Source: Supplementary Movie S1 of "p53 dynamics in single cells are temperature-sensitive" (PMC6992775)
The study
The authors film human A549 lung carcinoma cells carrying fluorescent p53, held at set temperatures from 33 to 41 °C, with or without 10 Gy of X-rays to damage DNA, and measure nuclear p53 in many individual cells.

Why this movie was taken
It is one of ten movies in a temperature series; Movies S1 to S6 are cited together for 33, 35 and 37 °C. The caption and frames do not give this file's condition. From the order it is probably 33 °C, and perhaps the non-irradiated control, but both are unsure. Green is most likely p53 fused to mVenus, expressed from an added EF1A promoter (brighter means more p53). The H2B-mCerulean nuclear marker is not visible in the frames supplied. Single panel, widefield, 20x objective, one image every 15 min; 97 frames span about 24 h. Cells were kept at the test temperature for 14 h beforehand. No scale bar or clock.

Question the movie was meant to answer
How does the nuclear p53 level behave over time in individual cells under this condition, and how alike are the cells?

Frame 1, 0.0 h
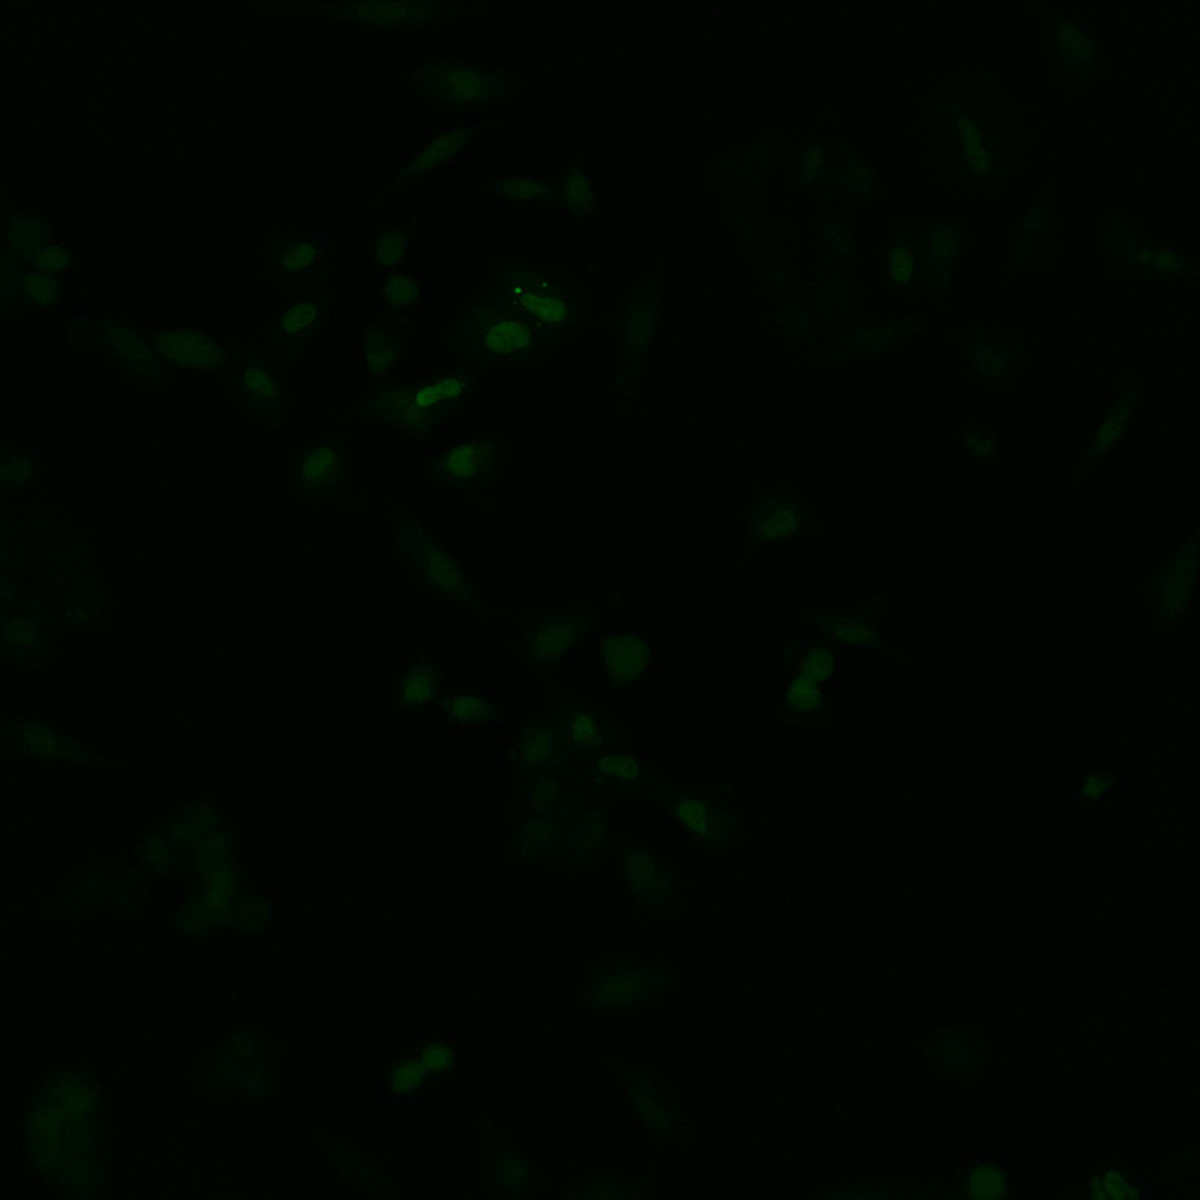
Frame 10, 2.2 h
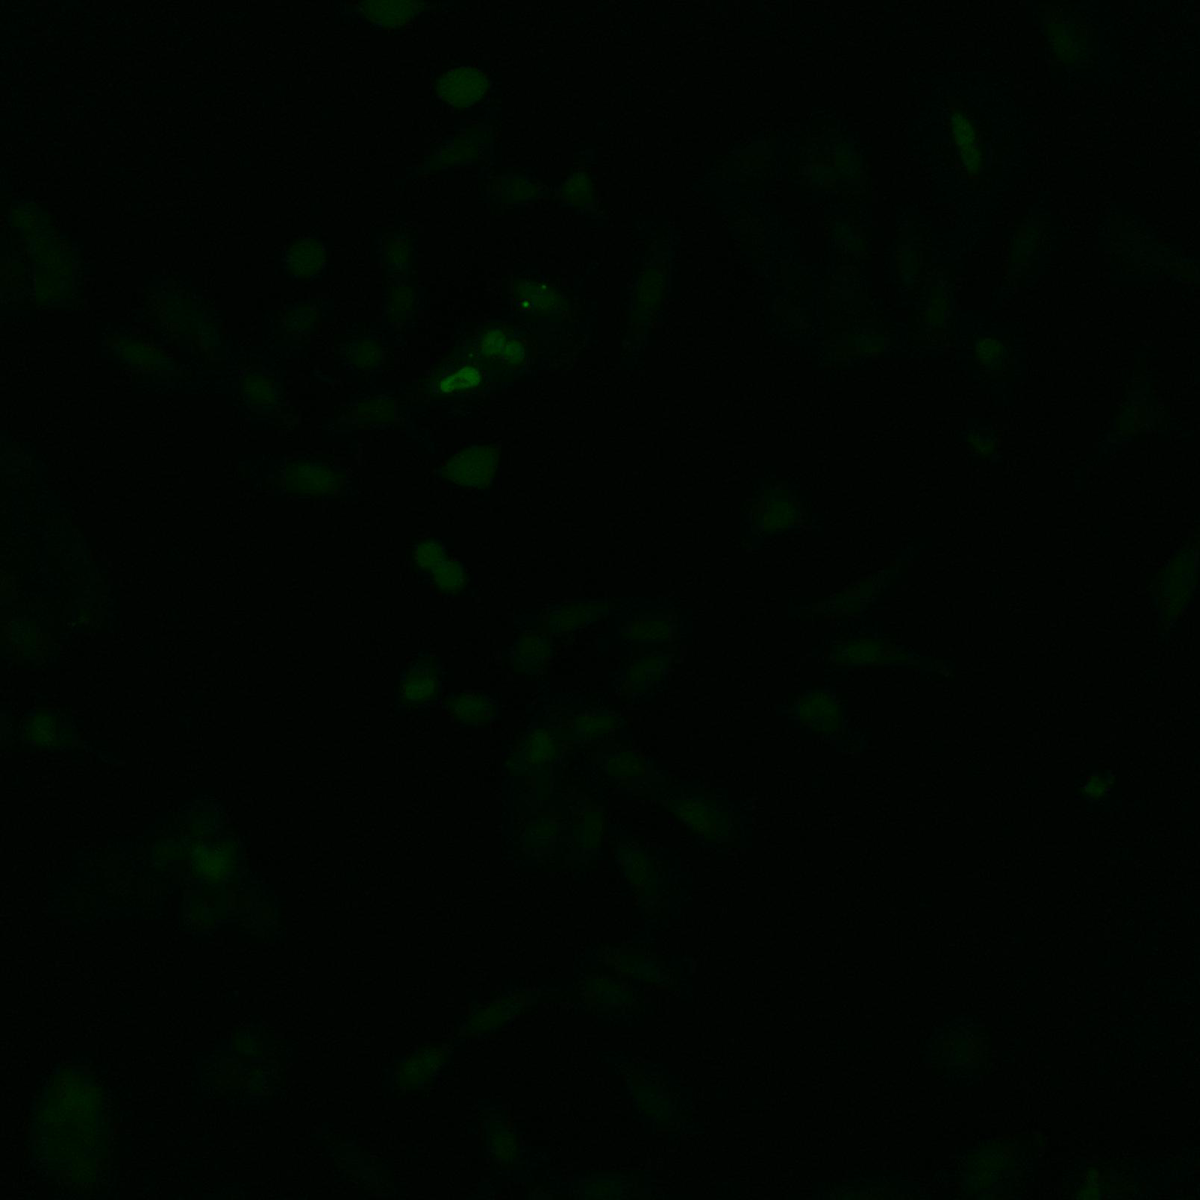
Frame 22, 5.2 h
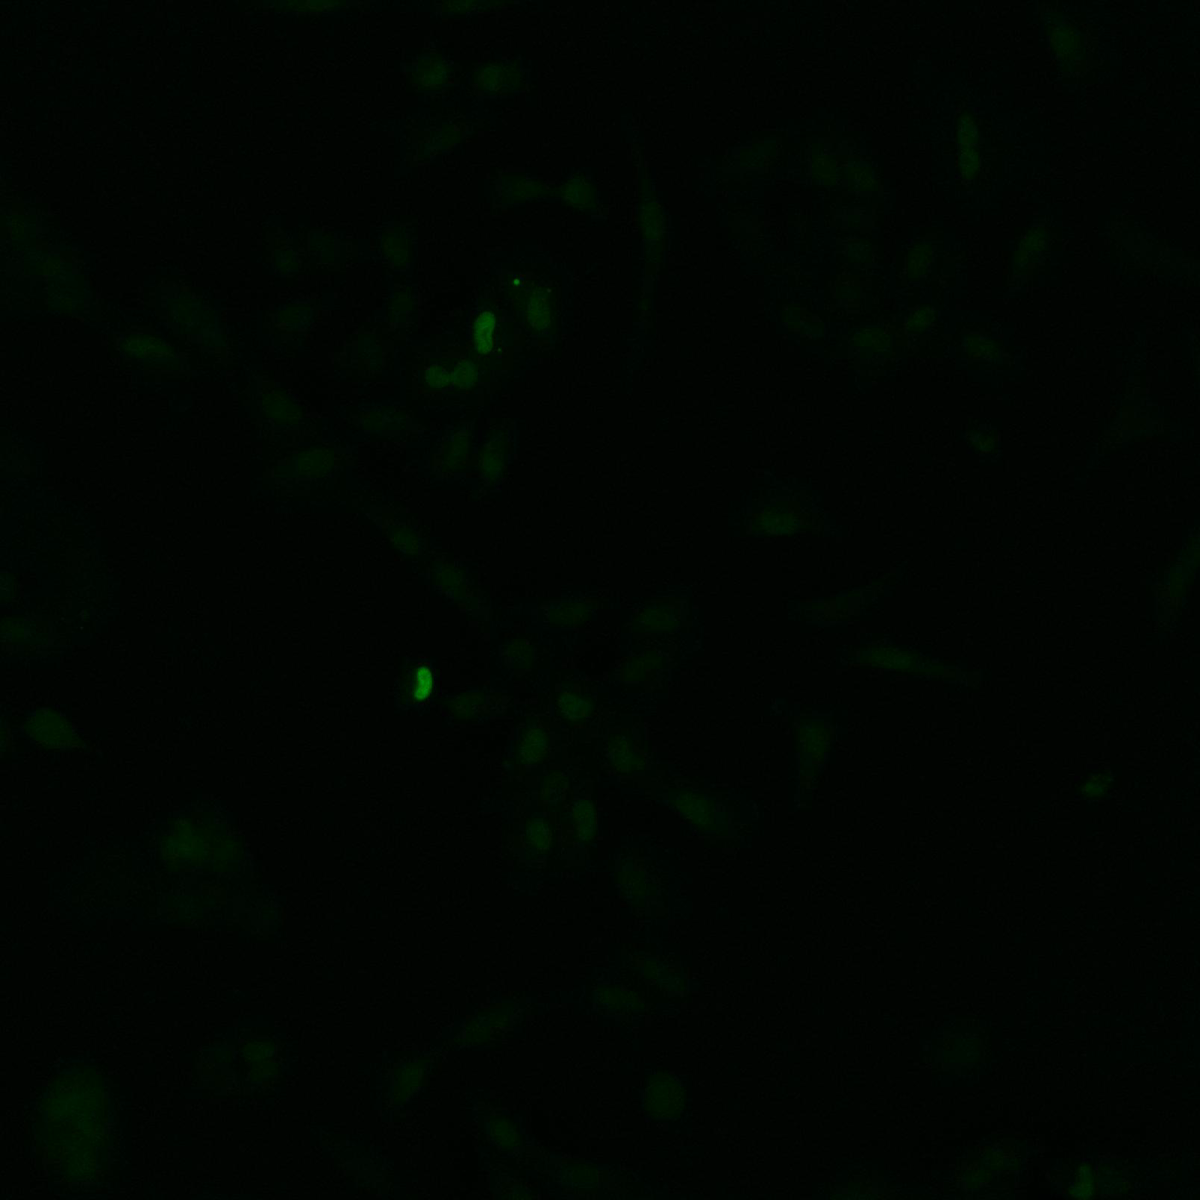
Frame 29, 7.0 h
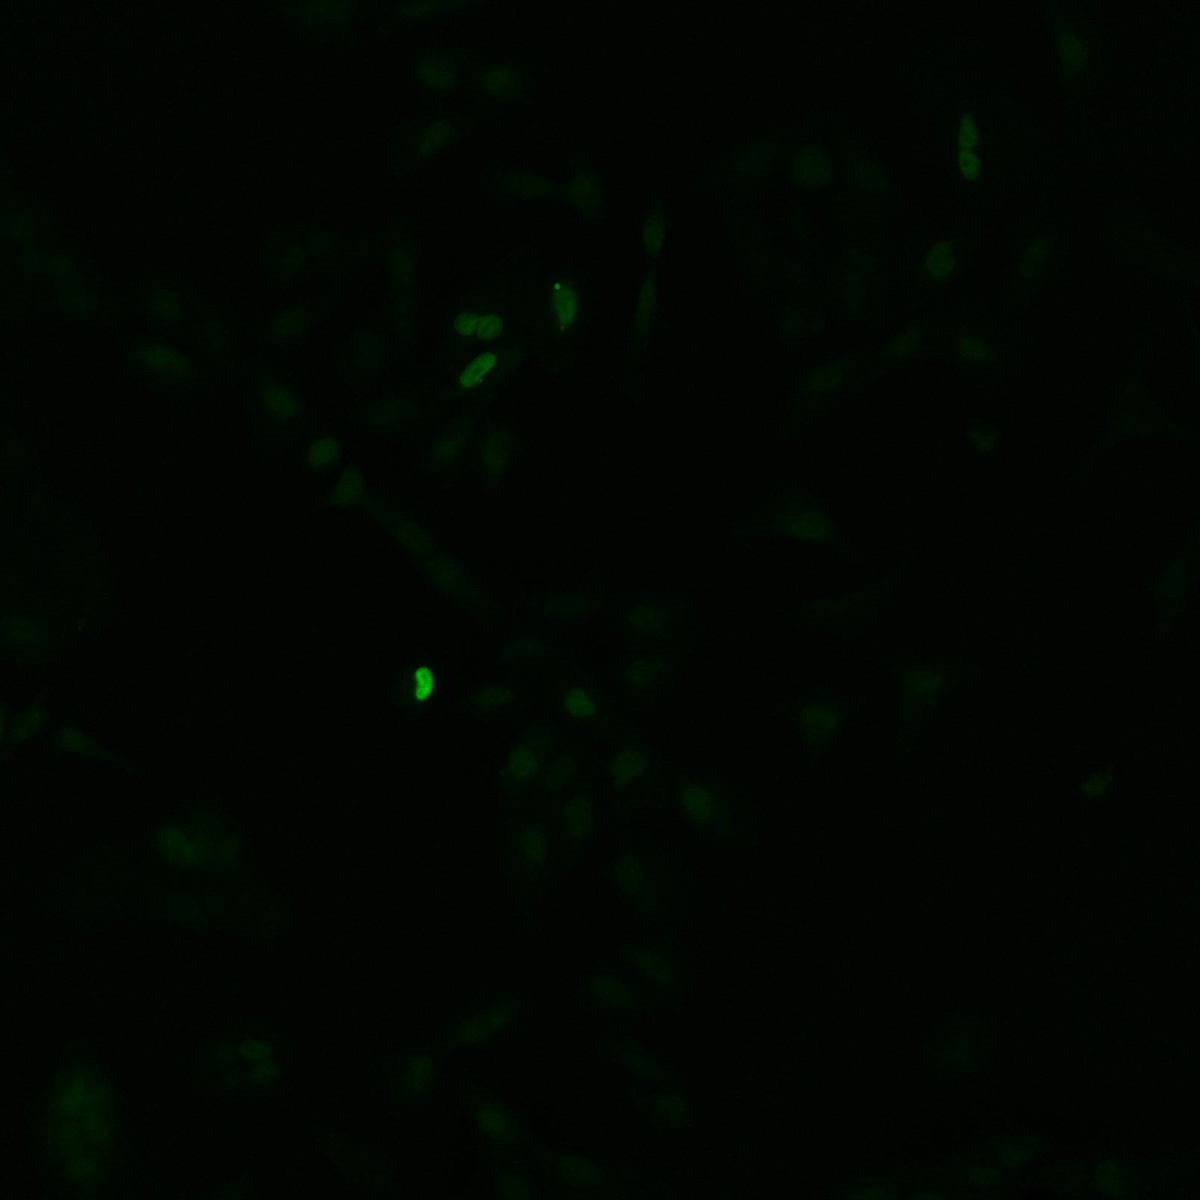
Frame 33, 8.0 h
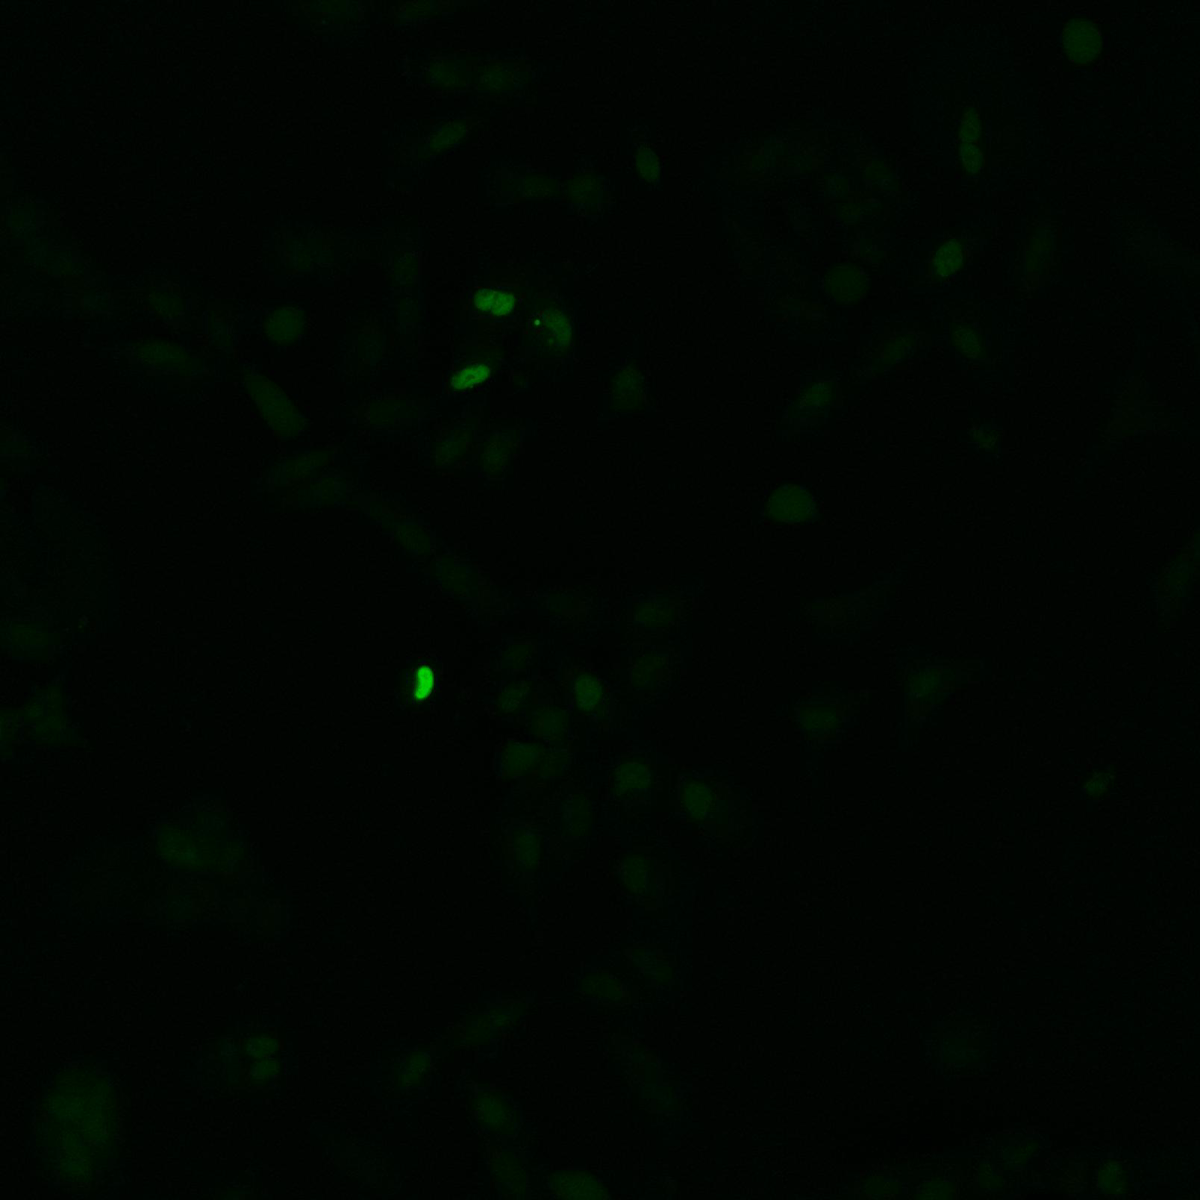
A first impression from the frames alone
A nucleus turns two-lobed in the first 1.2 h, before its p53 climbs for hours; it may be an unfinished division rather than interphase lobing. Seen: at 0.0-0.5 h this is one smooth, evenly filled oval. By 1.2 h it is two touching, dimmer bodies. They stay together for 23 h, gain p53 in parallel from about 5 to 16 h, and show a signal-filled neck from about 13-14 h. The notes called the first step lobing without rounding, but a smooth oval giving two dimmer bodies is also how dividing cells in this field look. Known: chromatin bridges and failed cytokinesis can cause DNA damage and activate p53. Inference: the order (split shape first, p53 some hours later) fits either a bridged or failed mitosis, or nuclear constriction that then stabilises p53. If so, this is a visible event followed by a slow p53 ramp instead of pulses. The start falls at the edge of the movie, the oval could be a two-lobed nucleus seen end-on, and this is one cell.

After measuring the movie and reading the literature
Paired nucleus swings open; no division seen
In one cell, a notched nucleus that was already high in p53 opened into two touching lobes with no visible sign of dividing; hours later p53 built up in both lobes, as it also did in a nearby cell with a single nucleus.

Three tests this question needs could not be run: H2B in the first frames is not in the file, the cell's history before time zero was not filmed, and no blinded comparison of paired with single nuclei was made. What follows rests on one cell, one dividing neighbour and five hand-picked paired or multinucleate cells.

The reader saw a smooth oval nucleus become two dimmer touching bodies, then fill with p53, and suspected an unfinished division. The change of outline is real. Enlarged, the nucleus at 0-0.75 h has an edge notch and the dark spots of an interphase nucleus. A seam is clear at frame 2, weak at frame 4 and little or absent at frames 1 and 3, so whether it began as one notched nucleus or two pressed together is open. Between frames 4 and 5 it opens, with area and total signal nearly unchanged (98% kept) and p53 still nuclear (ring ratio about 0.2). The one dividing neighbour measured rounds up, fills evenly and loses that contrast (0.05-0.07) before becoming two cells. The target's dimming comes over the following four hours, and focus may contribute. Its lobes later fold closer and reopen. The simplest account is an interphase nucleus, already bilobed or double, swinging open.

The later p53 rise is real: about sevenfold from 5 to 13 h, alike in both lobes. After that the display ceiling compresses the values. At three early frames the neck is what two touching blurred discs would give; from about 13 h it is longer, but lobe shape and clipping leave a bridge unproven.

Shape does not predict the rise. Two of five paired or multinucleate cells make one large sustained rise, two fluctuate and one stays low; the single-nucleus cell traced ramps too. Blur in some dim frames may exaggerate the fluctuations. The S5 pair resembles the target in p53, but its lobes separate at frames 81-89 and it may be two cells.

In what I opened, the source paper treats heterogeneity statistically and removes division signals because rounding brightens cells. Figures 3-5 and the supplementary plots were not viewed. That cytokinesis failure stabilises p53 is established in A549 (PMC5287111), and spontaneous binucleated fibroblasts have raised p53 (PMC13147676).

Verdict: opening confirmed in one cell; mitosis at that moment very unlikely (about 3%); the order from split to p53 is not supported as cause, since p53 was already high at the start. Little is left as new.

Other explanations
1. Mitosis or failed mitosis at 0.5-1.2 h (about 3%). For: one body becomes two. Against: no rounding, no loss of nuclear contrast, 98% of signal kept, unlike the 1 mitosis measured.

2. Constriction of a truly single nucleus during frames 1-5 (about 15%). For: no clear seam at frames 1 and 3; the neck narrows and lengthens from about 13 h. Against: notch already at frame 1, folding is reversible. That it stabilises p53 is untested; p53 was already high and a single nucleus ramps too.

3. Two separate cells whose nuclei touch (about 7%). For: touching discs explain the neck at the three early frames measured. Against: together for 23 h, matched p53, longer link later.

Within the best explanation, a failed division before frame 1 is one possible origin (cell fusion is another; a check shows fusion occurs in A549). It was not filmed and I cannot rank these. For it: paired similar lobes, high p53 at the start, and known p53 activation after cytokinesis failure in A549.

Display artefact: explains the late plateau, widening and part of the filled neck, not the 5-13 h rise.

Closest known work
Nearest: PMC5287111 (passages opened). Forced cytokinesis failure in A549 activates Caspase-2 as early as 6 h, cleaves MDM2 and stabilises p53. Same: cell type and p53 rise with doubled nuclei. Differs: drug-forced, population immunoblots, no single-cell p53 movie. What is left as new here is only a single-cell trace of one unperturbed-looking paired nucleus with uncertain origin.

PMC13147676 (passages opened): spontaneous binucleated mouse fibroblasts, mostly from cytokinesis failure, have more p53 and gamma-H2AX. Differs: mouse primary cells, fixed p53 staining.

PMC8035210 (passages opened): multinucleated RPE1 cells after CENP-E inhibition arrest in G1, independent of p53. Differs: drug-induced; no p53 trace in the passages read.

PMC9560164 (passages opened): A549 tracking with cell fusion and multipolar division, another origin for paired nuclei. Differs: no p53 signal over time in the passages read.

PMC5394551 and PMC10673849 (abstract openings only): single-cell p53 dynamics and endogenous damage. Not checked for nuclear shape.

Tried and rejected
Automatic bilobed survey: S1 37 of 622 object-frames, S2 35 of 793, S5 21 of 519, S9 36 of 863. The S1 and S2 galleries are mostly blurred or overlapping nuclei. Flagged medians against all objects: S1 13 against 10, S2 13 against 12, S5 13 against 7, S9 26 against 22. Object-frames are not independent, so this is not used as enrichment.

S5 pair: tracker split the lobes and was lost; replaced by a fixed region. There the pair appears as two separate components at frames 81-89, and at frames 1-15 one nucleus is brighter and they overlap, so S5 may be two cells.

Target segmentation merged with a neighbour at frames 14, 24 and 25; frames 15 and 26 were partly truncated. Lobe labels can swap between frames. The first late montage missed the target; replaced by checks. Touching-disc simulation used circular lobes; the real lobes are teardrop-shaped, and the neck stretch shrinks again to 6 px at frame 84 and 0 at 97 as clipping widens the object, so the bridge stays unproven. Condition of S1 and S5 is not stated; divisions in S1 suggest a non-irradiated control (inference).

